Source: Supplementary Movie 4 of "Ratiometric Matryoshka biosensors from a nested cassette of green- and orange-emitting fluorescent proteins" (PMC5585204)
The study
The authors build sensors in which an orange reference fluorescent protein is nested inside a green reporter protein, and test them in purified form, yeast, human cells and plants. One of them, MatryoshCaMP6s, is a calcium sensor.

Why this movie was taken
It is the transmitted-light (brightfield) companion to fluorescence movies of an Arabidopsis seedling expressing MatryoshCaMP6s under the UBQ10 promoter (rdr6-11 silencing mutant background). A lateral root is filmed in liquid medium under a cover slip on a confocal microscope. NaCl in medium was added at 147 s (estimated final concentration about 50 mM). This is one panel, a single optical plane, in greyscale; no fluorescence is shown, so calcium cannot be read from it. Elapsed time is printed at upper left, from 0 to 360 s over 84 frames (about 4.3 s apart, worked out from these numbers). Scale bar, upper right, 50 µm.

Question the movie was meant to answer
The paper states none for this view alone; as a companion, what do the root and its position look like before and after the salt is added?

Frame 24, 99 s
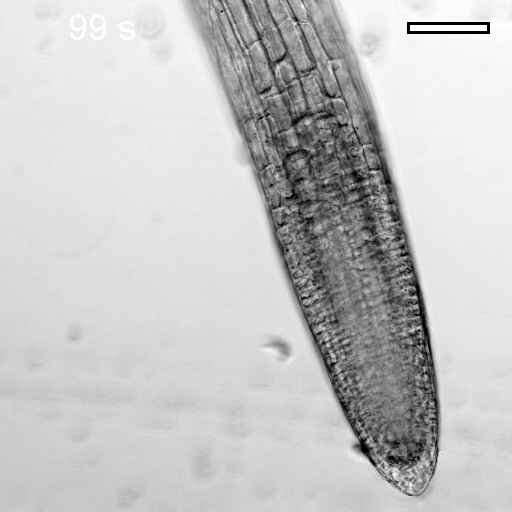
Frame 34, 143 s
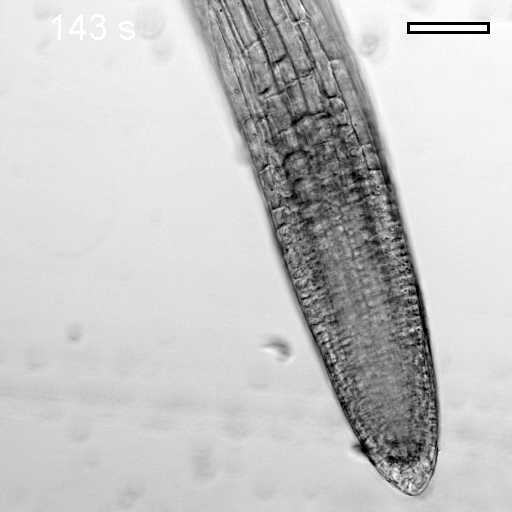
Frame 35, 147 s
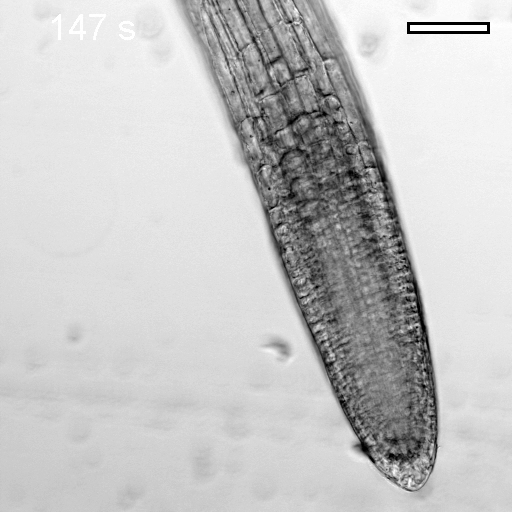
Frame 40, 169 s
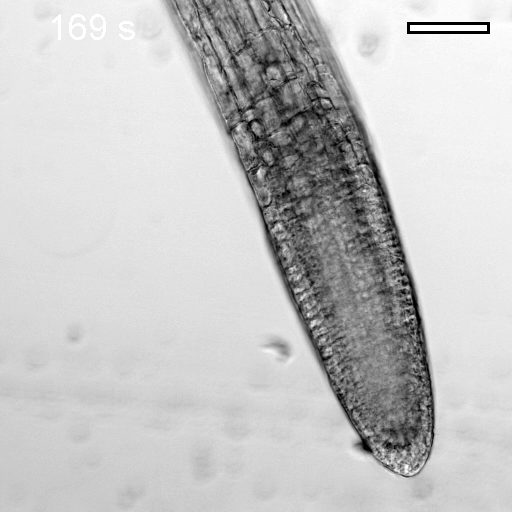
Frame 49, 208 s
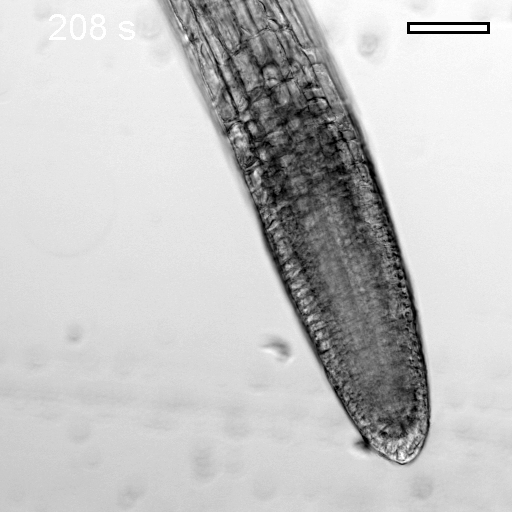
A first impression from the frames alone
Shortening starts at both ends of the tip half and reaches the middle of the meristem later. Measured in the notes: by 169 s the transition and the cap had shortened by about 5-7%, the mid-meristem by only 1-3%, with the meristem catching up by 208 s. Inference: zones may differ in hydraulic conductance, wall stiffness or salt access. A single front travelling from one end does not naturally give early response at both ends. The companion movie reportedly has calcium rising in a similar order, so water loss may set where calcium rises, or a shared salt arrival may set both.

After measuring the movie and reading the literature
Salt shortens root cap and elongating cells first
In the one root filmed, the cap and the elongating cells shorten by several percent in the first frames after salt is added, while the dividing cells between them shorten far more slowly at first and reach about 8-9% only by the end of the movie.

Limits first: this is one root and one salt event. No sorbitol, tracer dye, blocker or 3D volume exists here, so the cause is untested.

When a root meets salty water its cells lose water and the organ shortens. In this root the early shortening is uneven. I tracked brightfield texture along the tip and measured six zones. In frame 35, the frame marked as salt addition, two of six zones had shortened by more than 2% (cap 3.7%, elongating cells 2.5%); the other four had changed by at most 0.3%. By 169 s brightfield gives 12% in the cap, 5% in elongating cells and 2-3% between them. The tracker recovered artificial compressions in all six zones, and separate patch matching gave the same early order. The orange z-projection, less sensitive to focus, also showed both ends leading at frame 36. It gave only half the brightfield cap value by frame 40, and the green channel did not resolve the cap. The order is therefore firm, the size of cap shortening is not, and late cap values are weakest because the view rearranges.

The word 'later' needs care. The meristem starts at most one or two frames behind; its initial rate is about ten or more times lower, and the gap narrows within seconds as the elongating zone levels off. A slow inward progression from the cap cannot be excluded. The upper early zone lies mostly above about 220 µm, higher than the reader placed it.

The likeliest cause is ordinary: vacuole-filled cells lose water quickly and small dense cells slowly. Retracted protoplasts appear in the elongating zone within about 15-20 s. Root width does not settle it, narrowing by more than 1% in only three of six zones. Uneven salt access remains a serious rival.

Calcium follows a broadly similar order, but its half-rise forms two converging fronts meeting near 166 µm. Strain and calcium timing rank together over the whole tip (rho 0.84) and less well within the meristem (0.38-0.60), although strongly again in its upper part. Whether water loss sets where calcium rises is neither shown nor excluded.

The paper plots only whole-field calcium. Fig. 3d shows the shorter root without comment, and Supplementary Fig. 7 gives averages and pre-salt images. Rapid osmotic contraction of root tips is known; the nearest paper opened says it blocked tracking for minutes in poplar. What remains new is a zone-by-zone order in the first seconds, in one root, after a limited search that left a paper on bi-directional calcium signals unopened.

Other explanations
1. Uneven salt access (meristem reached later or through thicker tissue): about 25%. For: salt was added by hand at the cover-slip edge; 2% strain is reached progressively inward from the cap (frame 36 at 34 µm to 45 at 93 µm); outer-lane calcium half-rise leads inner by about 1 frame in mid-meristem. Against: meristem strain starts within 1-2 frames. May act together with the leading explanation.
2. Local tilt or focus change as main cause: about 5%. Against: 10% shortening needs about 26 degrees and 5% about 18 degrees (arithmetic); fine contrast in the cap is steady through frame 38 (29.8 to 28.4); left, mid and right lanes shorten together; the orange z-projection shows both ends at about -4.5% at frame 36 with mid-meristem -0.3. For: elongating contrast falls from 25.1 to 22.6 between frames 36 and 38, brightfield cap strain is up to twice the orange value, and the cap view rearranges late.
3. Push by added liquid: about 3%. Change persists and grows >200 s; debris stays still.
4. Tracker artefact for the early order: <2%; for late cap size it is a real concern.
5. Single travelling front from one end: disfavoured, both ends lead. Two inward progressions are not excluded.
6. Calcium drives shrinkage: about 3%; 0.5% strain precedes calcium half-rise by about 3 frames, but the thresholds differ in kind.

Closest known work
Nearest opened: PMC5100013 (keyword passages), poplar roots under PEG: immediate root contraction and movement 'prevented focus and growth monitoring for a few minutes', probably from turgor change; it cites Pritchard 1991 and Frensch & Hsiao 1994 for very rapid turgor loss. Same: fast osmotic contraction of the apex. Left as new here: the order by zone in the first seconds, in one root.
PMC4844282 (opened): vacuole-driven plasmolysis of Arabidopsis hypocotyl cells starts immediately; consistent with vacuolate cells shrinking fast, but not in root tips.
PMC6969899 (opened): day-scale root response to osmotic shock; no seconds-scale shrinkage in passages read.
NOT opened: PMC9871814 (abstract opening), bi-directional calcium signals in Arabidopsis primary roots under osmotic stress, possibly the closest for calcium; PMC8333316 (abstract opening), Raman imaging of root water.

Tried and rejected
A long late onset in the meristem: not needed, slow rate explains most of the lag; a 1-2 frame delay stays open. Width as volume evidence: not usable in cap and mid-meristem. Green tracking of the cap and single-frame meristem tracking in fluorescence: too noisy. Patch matching in the cap at frame 40: failed. Calcium 4-sigma onsets vary with lane and baseline noise, so half-rise was used. Front speed is one straight fit spanning both fronts, so only rough. Cap ratio values may be biased by strong orange signal.

